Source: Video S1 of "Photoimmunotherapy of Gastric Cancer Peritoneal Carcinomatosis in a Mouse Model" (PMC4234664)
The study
The authors test photoimmunotherapy, in which an antibody carrying a light-activated dye binds cancer cells that are then exposed to near-infrared (NIR) light. They use N87-GFP cells, a human gastric cancer line that expresses the surface receptor HER2 and GFP, in culture and in mice. The conjugate, tra-IR700, is the anti-HER2 antibody trastuzumab linked to the photosensitizer IR700.

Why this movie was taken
It is part of the microscopy of the treatment in culture. One N87-GFP cell, incubated with tra-IR700 (10 µg/mL in the methods, 6 h at 37°C) and washed, is filmed in a single panel by DIC (transmitted light, greyscale). No fluorescent marker is shown; a companion movie shows propidium iodide, a dye for compromised membranes. Flashing light in the movie is the NIR irradiation (2 J/cm2). Total observation is 25 min over 300 frames, about 5 s per frame if evenly spaced. No clock or scale bar is visible in the first and last frames.

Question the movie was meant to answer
Does the form of a tra-IR700-treated cell change after NIR irradiation, and if so how and when?

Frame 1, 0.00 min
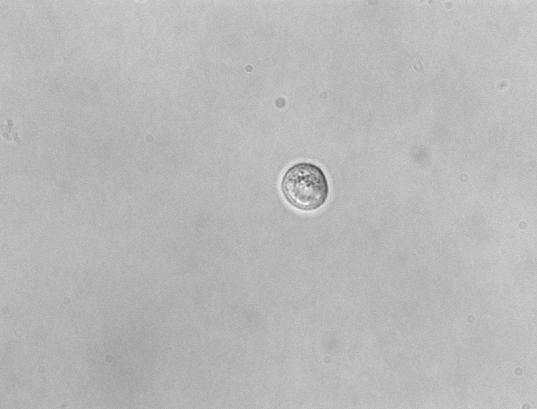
The N87-GFP gastric cancer cell still controls its volume: its outline is smooth, with no blebs, and its interior is densely textured. A living cell holds this state because its plasma membrane keeps ions and proteins apart, ion pumps offset the steady inward leak of salt and water, and the actin cortex braces the membrane from beneath. N87 cells carry abundant HER2 on that membrane, so trastuzumab should have placed IR700 mainly at the surface, although six hours at 37°C probably let some conjugate enter endosomes. DIC cannot show where it sits.

The cell is nearly round and alone, with no visible spread lamella, so it is probably loosely attached or recently plated; rounding for mitosis is possible, but no chromosomes can be made out. Dark granules, probably vesicles and other organelles, crowd one side, and the smoother, paler area beside them may be the nucleus.

The experiment asks whether exciting IR700 breaks the barrier. In other work, NIR-activated antibody–IR700 damages the membrane of target cells within minutes, and water influx swells and bursts them. Bound conjugate alone has not visibly deformed this cell, which gives a baseline for swelling, blebbing or loss of internal contrast.

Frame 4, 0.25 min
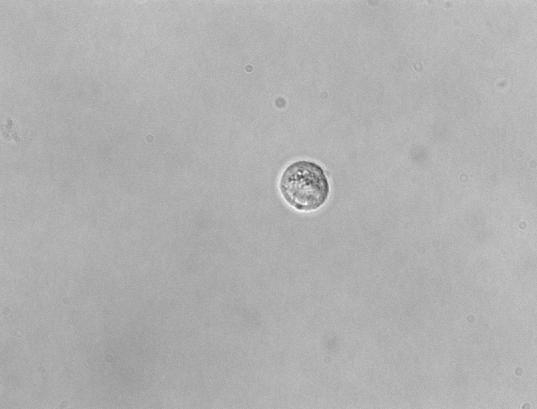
The cell starts to change form as soon as it is lit: the NIR flash fills the field at about 0.08–0.17 min, and in the next view the cell is about 3% wider, which for a sphere would be roughly 9% more volume. Salt and water are probably entering faster than its pumps can offset. Excited IR700 damaging the membrane would do this, and the order, light then swelling, fits. The flash may stand for a longer exposure than its two frames suggest, and a small focus change across it could move the edge of a round cell, so the first few percent are less secure than the timing.

The surface has also become uneven. A shallow notch with a very faint bump over it lies on the granule-rich side, and a small dark body sits at the opposite margin. Both are probably sites where membrane is beginning to lift off the cortex. The granules remain clustered and the interior keeps its contrast, so the cell has not burst or visibly lost its contents.

This movie has no unlit or unlabelled cell, but in HER2-positive breast cancer cells neither light alone nor tra-IR700 alone caused membrane damage [PMC9972010].

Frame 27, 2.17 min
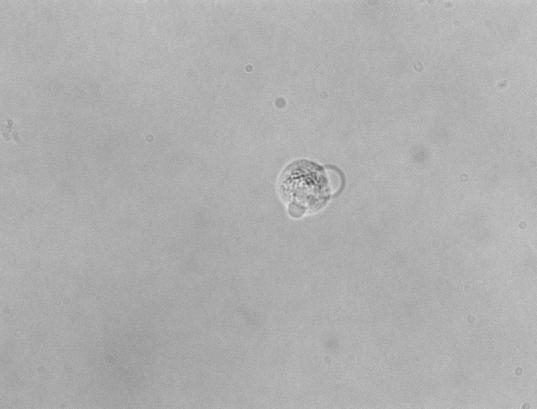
The cell is losing control of its volume and its surface: two blebs, distinct from about 0.4 min, grow steadily and neither retracts. One starts at the notch and the other at the small dark body, so both features marked where membrane would detach. The first enlarges gradually, then widens sharply at its base at about 1.8 min, between one frame and the next, as if a stretch of membrane had peeled off the cortex at once. It holds no visible granules, and the cell's old edge persists beneath it, so the cortex probably still holds organelles back while fluid passes through.

The body is also about 11% wider than before the light and its edge and interior have lost contrast, which supports water entry and diluted cytoplasm. The widening is gradual and continuous, so a single focus shift at the flash cannot account for it. Ordinary blebs are usually retracted by a rebuilt actin cortex within a minute or two [PMC4632591]; here that repair seems to be failing. All of this follows the NIR flash within two minutes, which fits membrane damage by excited IR700, though DIC cannot show whether the membrane leaks.

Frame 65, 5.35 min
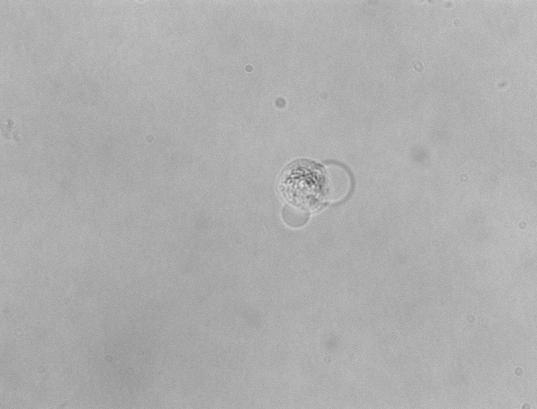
The damaged cell keeps taking on fluid, and most of the expansion now goes into its two blebs. Over three minutes the larger bleb widens by about a third and the smaller by some 60%, while the granular body widens by only about 5%. On so large a sphere that is still roughly 15% more volume, so the body is filling too. The cortex probably slows it, so pressure drives much of the fluid out where membrane has detached. The larger bleb's base also broadens, which fits further peeling.

Both outlines advance more slowly with time, but a larger sphere needs more fluid for each step outward, so this need not mean that influx is easing. A bilayer stretches only a few percent before rupturing, so the cell must draw membrane from elsewhere, probably surface folds and microvilli, and that reserve is finite.

Neither bleb retracts, which strengthens the case for failed cortical repair. Their smooth interiors show that organelles remain behind. The cell has not visibly burst, and no second flash appears, so the swelling continues minutes after the light, as expected from lasting membrane damage.

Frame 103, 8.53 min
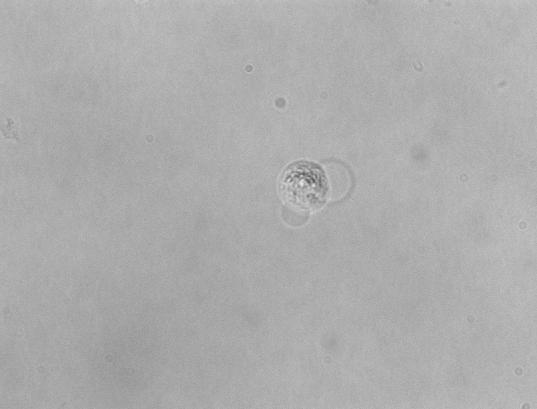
The cell suddenly gives way. Body and blebs keep creeping outward until 7.8 min, when the body is about 20% wider than before the light. Then, between two frames about 5 s apart, the body narrows by about 7%, the larger bleb's radius drops by a similar fraction, and growth turns into shrinkage. The smaller bleb begins to recede too. The bleb rims lose about a third of their contrast in the next half minute. A focus change is unlikely, because debris in the field looks the same across the step.

This is what a rupture should do: once a hole opens, pent-up pressure drives fluid out at once, tension falls everywhere, and soluble protein follows, so the blebs' contents become optically more like the medium. Actin contraction could squeeze a cell, but would not readily shrink body and detached blebs together within seconds. I cannot see the hole, so rupture remains an inference. In other work, round MDA-MB468 cells given this kind of treatment blebbed and then ruptured about 7.5 min after a 48 s exposure, and rupture left cell volume steady or lower [PMC5732807]; here the step comes about 7.7 min after the flash.

The blebs do not vanish and the granular body keeps its organelles. Its margin beneath the larger bleb snaps into a smoother, continuous arc, so a cortex or cytoskeletal gel probably still holds it together after the pressure is gone.

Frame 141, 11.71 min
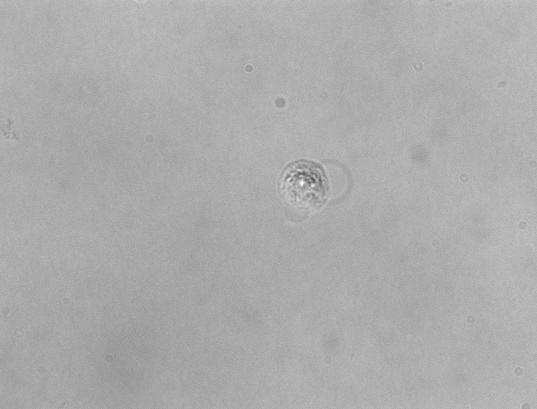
The cell's blebs go on slowly deflating after the sudden loss of pressure. Over three minutes the smaller bleb loses roughly a quarter of its projection from the body and the larger about a tenth to a seventh. Both shrink gradually while staying rounded, and their rims fade further.

Continued loss of solutes through a ruptured membrane fits best: as protein escapes, less osmotic pressure opposes membrane tension, and fluid is squeezed out. Actin-driven retraction usually takes a minute or two, and contraction may thicken or wrinkle the retracting cortex. This slow, smooth shrinkage looks more like passive deflation than repair, though DIC cannot exclude weak cortical recovery.

The body meanwhile widens again by 2–3%, regaining part of the width it lost in the collapse. On so large a sphere that is a volume similar to what the blebs give up, so some of their fluid may be flowing back beneath the cortex rather than out of the cell. The organelles remain packed within the body, so a cytoskeletal gel probably still retains them. It may be relaxing or rehydrating after the abrupt outflow.

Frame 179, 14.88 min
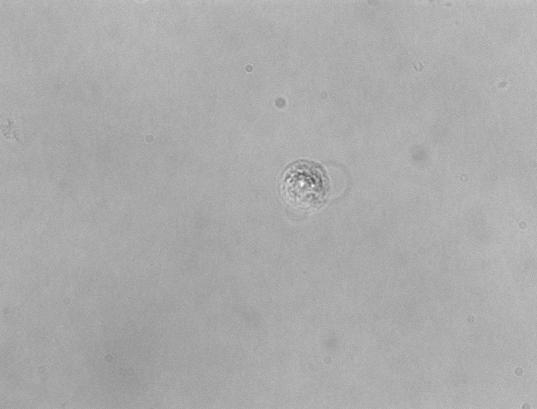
The damaged cell appears to be settling toward equilibrium with the medium: its blebs now shrink very little, while their rims keep fading gradually. Over three minutes the smaller bleb recedes slightly and the larger barely moves. Actin-driven retraction should have pulled them in by now, so cortical repair looks still less likely. If the earlier collapse left a hole open, the remaining protein and salt differences would be running down, leaving little osmotic pressure to hold the blebs out and little tension to pull them in. They could then persist as slack, dilute sacs. Debris in the field changes slightly at about 14.4 min, so a small focus shift may account for part of the late fading.

The granular body keeps its width, and its organelles hold almost the same arrangement throughout. Living cytoplasm usually shuffles its vesicles over minutes, so this stillness suggests that ATP-driven transport has failed or that the cytoplasm has gelled. Crowding could also restrict movement, and DIC alone cannot establish death.

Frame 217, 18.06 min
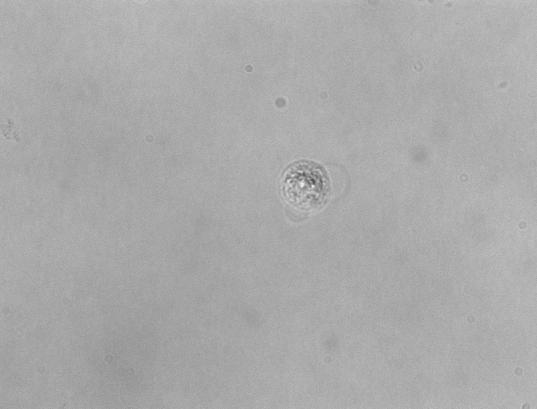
The cell's form has nearly stopped changing, as expected if the forces that first swelled it have run down. Over three minutes the granular body keeps essentially the same width, and the larger bleb recedes only marginally while its rim becomes a little fainter. Neither bleb is pulled back into the body, so cortical repair still isn't evident.

The smaller bleb no longer recedes. Its rim becomes easier to see and may sit slightly farther out, which weakens rim fading alone as a simple measure of protein loss. Slight refilling is possible, but the two bleb rims change in opposite ways, so a slight change of focus or cell height may explain some of this. The sudden shrinkage at 7.8 min and the slow deflation after it remain better evidence for rupture and leakage.

The main organelle clusters keep their places although the fine texture looks sharper, consistent with stalled transport or gelled cytoplasm. The persistent body suggests that internal scaffolding still holds the organelles together, even if the membrane no longer controls volume.

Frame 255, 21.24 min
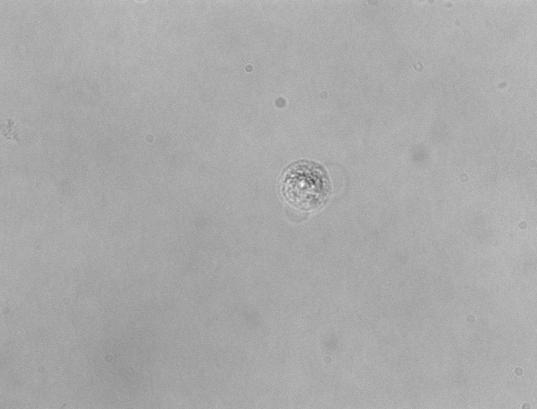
The cell has reached a near-static end form, as expected if the collapse at 7.8 min opened the membrane and it never resealed. If pumps had failed behind a membrane that had resealed and still retained protein, trapped protein would draw in salt and water, and the blebs should swell again. Instead, over three minutes the granular body and smaller bleb keep their size, while the larger bleb recedes slightly as its rim fades a little more. Probably solutes, including some protein, have largely equilibrated with the medium, though a stiffened cortex or membrane could also hold the form against a remaining osmotic difference. Restored pumping could hold volume steady too, but a recovering cell would be expected to rebuild cortex and retract its blebs, and neither bleb is being pulled in.

The organelle clusters again keep their arrangement, extending the stillness to nearly ten minutes. That strengthens the case for halted transport or gelled cytoplasm, though DIC still cannot prove death or show leakage directly.

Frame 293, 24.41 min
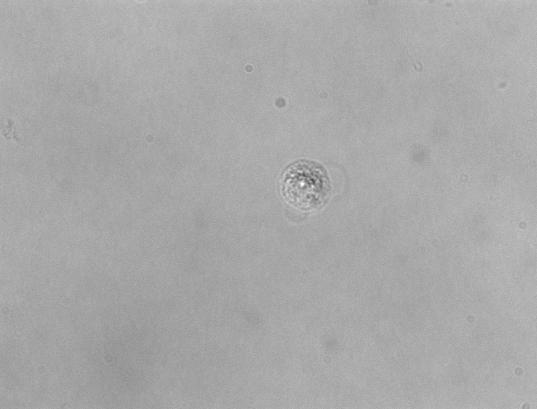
The cell shows no clear further change and ends this interval as a granular body carrying two persistent blebs. The body keeps its width and the blebs their positions. Their rims are slightly fainter, but differences this small could come from focus. The organelle clusters still hold their places, as expected if transport has stopped or the cytoplasm has gelled. Neither bleb has been reabsorbed more than twenty minutes after forming, so the cell shows no visible recovery.

Overall, the cell began to swell and bleb within seconds of the NIR flash, expanded for almost eight minutes, gave way abruptly, partly deflated and became still. The light was brief but the swelling went on for minutes, so what it left behind was probably lasting damage to the membrane. In other work, light makes IR700 lose its water-soluble ligands, and the now hydrophobic conjugate aggregates and damages the membrane [PMC9523356]. That fits this sequence, but DIC cannot show the chemistry.

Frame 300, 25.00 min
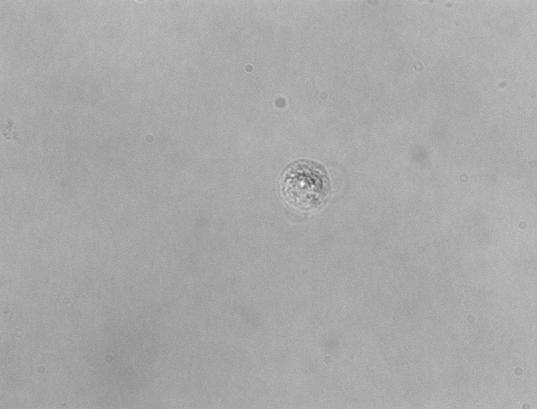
The cell shows no visible change over these last 35 seconds: the body keeps its width, the organelle clusters hold their places, and both blebs remain out. This fits a cell whose volume control and cortical repair have stopped, though so short an interval adds little to the preceding minutes of stillness. The bleb rims also brighten and fade between neighbouring frames without moving, so slight late fading is weak evidence for continuing protein loss. The sudden collapse at 7.8 min, with the fading and deflation that followed, is the better support for rupture and leakage.

The cell's form did change, and the flash times it: uneven surface and slight swelling in the first view after the light, clear blebs by 0.4 min, and collapse about 7.7 min after the light. In the companion movie of a different treated cell, propidium iodide signal rises only weakly at first. About 8 min after that cell's flash, a cloud of signal bursts out and disperses within a minute or two, after which the cell body keeps brightening to the end. That pattern suits slight early leakage followed by rupture, and its timing matches the collapse here, although the two cells are not the same. Cells given light without conjugate, or conjugate without light, would still be needed here to show that excited IR700 caused it.

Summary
A living cell holds its volume because its membrane retains ions and protein, pumps offset the inward leak of salt and water, and the actin cortex braces the surface. At 0 min this N87-GFP cell was smooth and unblebbed. The NIR flash fills the field at about 0.08–0.17 min. By 0.25 min the cell was about 3% wider and its surface uneven, and by 0.4 min two granule-free blebs were distinct. By 2.17 min the body was about 11% wider and had lost contrast, and the blebs were growing without retracting. This fits water entry and membrane detaching from cortex. Body and blebs kept expanding, ever more slowly, until 7.8 min, when the body was about 20% wider than at the start. Then, within about 5 s, the body narrowed by about 7%, the larger bleb shrank abruptly and the bleb rims began to fade, probably because the membrane ruptured and released pressure. The blebs partly deflated by 11.71 min while the body regained 2–3% of its width. Thereafter form changed little: the larger bleb receded slightly, organelle clusters held their places, and at 25 min both faint blebs remained, with no visible recovery.

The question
The movie answers this for one cell. Its form changes in three stages: swelling and blebbing that start in the first view after the flash, slow expansion for nearly eight minutes, then an abrupt collapse about 7.7 min after the flash and a still end form. Compare the smooth cell at 0 min with 2.17 and 5.35 min, then 8.53, 11.71 and 25 min. The cell never disintegrates, but the collapse is best read as a rupture whose hole cannot be seen. The flash precedes the change, which fits membrane damage by excited IR700. One cell without light-only or conjugate-only controls cannot prove the cause, though in HER2-positive breast cancer cells neither alone caused membrane damage [PMC9972010]. DIC cannot show permeability. In the companion movie a different treated cell shows weak propidium iodide signal, then a sudden outward burst of it about 8 min after its flash.

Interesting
1. Both blebs arose where a notch and a small dark body appeared by 0.25 min. These may be weak cortical attachments or patches of dense HER2–conjugate. I am confident of the match in position but not the cause. Imaging conjugate, actin and ezrin before irradiation would test it.

2. Swelling and rupture are separated by almost eight minutes. Damage may first admit salt and water, and tension may then tear a membrane whose reserves are used up; protein would escape mainly after the tear. The abrupt step is clear, and debris in the field does not change with it, so focus is an unlikely cause; that it is a rupture is a strong inference. Simultaneous GFP imaging, with dextrans of graded size in the medium, would test it: GFP should be lost, and large dextrans should enter, at the step. Raising the osmotic pressure of the medium with an impermeant solute should delay it.

3. The body stayed about 14% wider than at the start, with organelles nearly motionless from about 12 min, even after the collapse. A gelled cytoplasm or surviving scaffold may hold it open. The stillness is clear at this resolution; its cause is a guess. Organelle tracking with ATP reporters, and actin or keratin disruption, would separate energy failure from gelation.

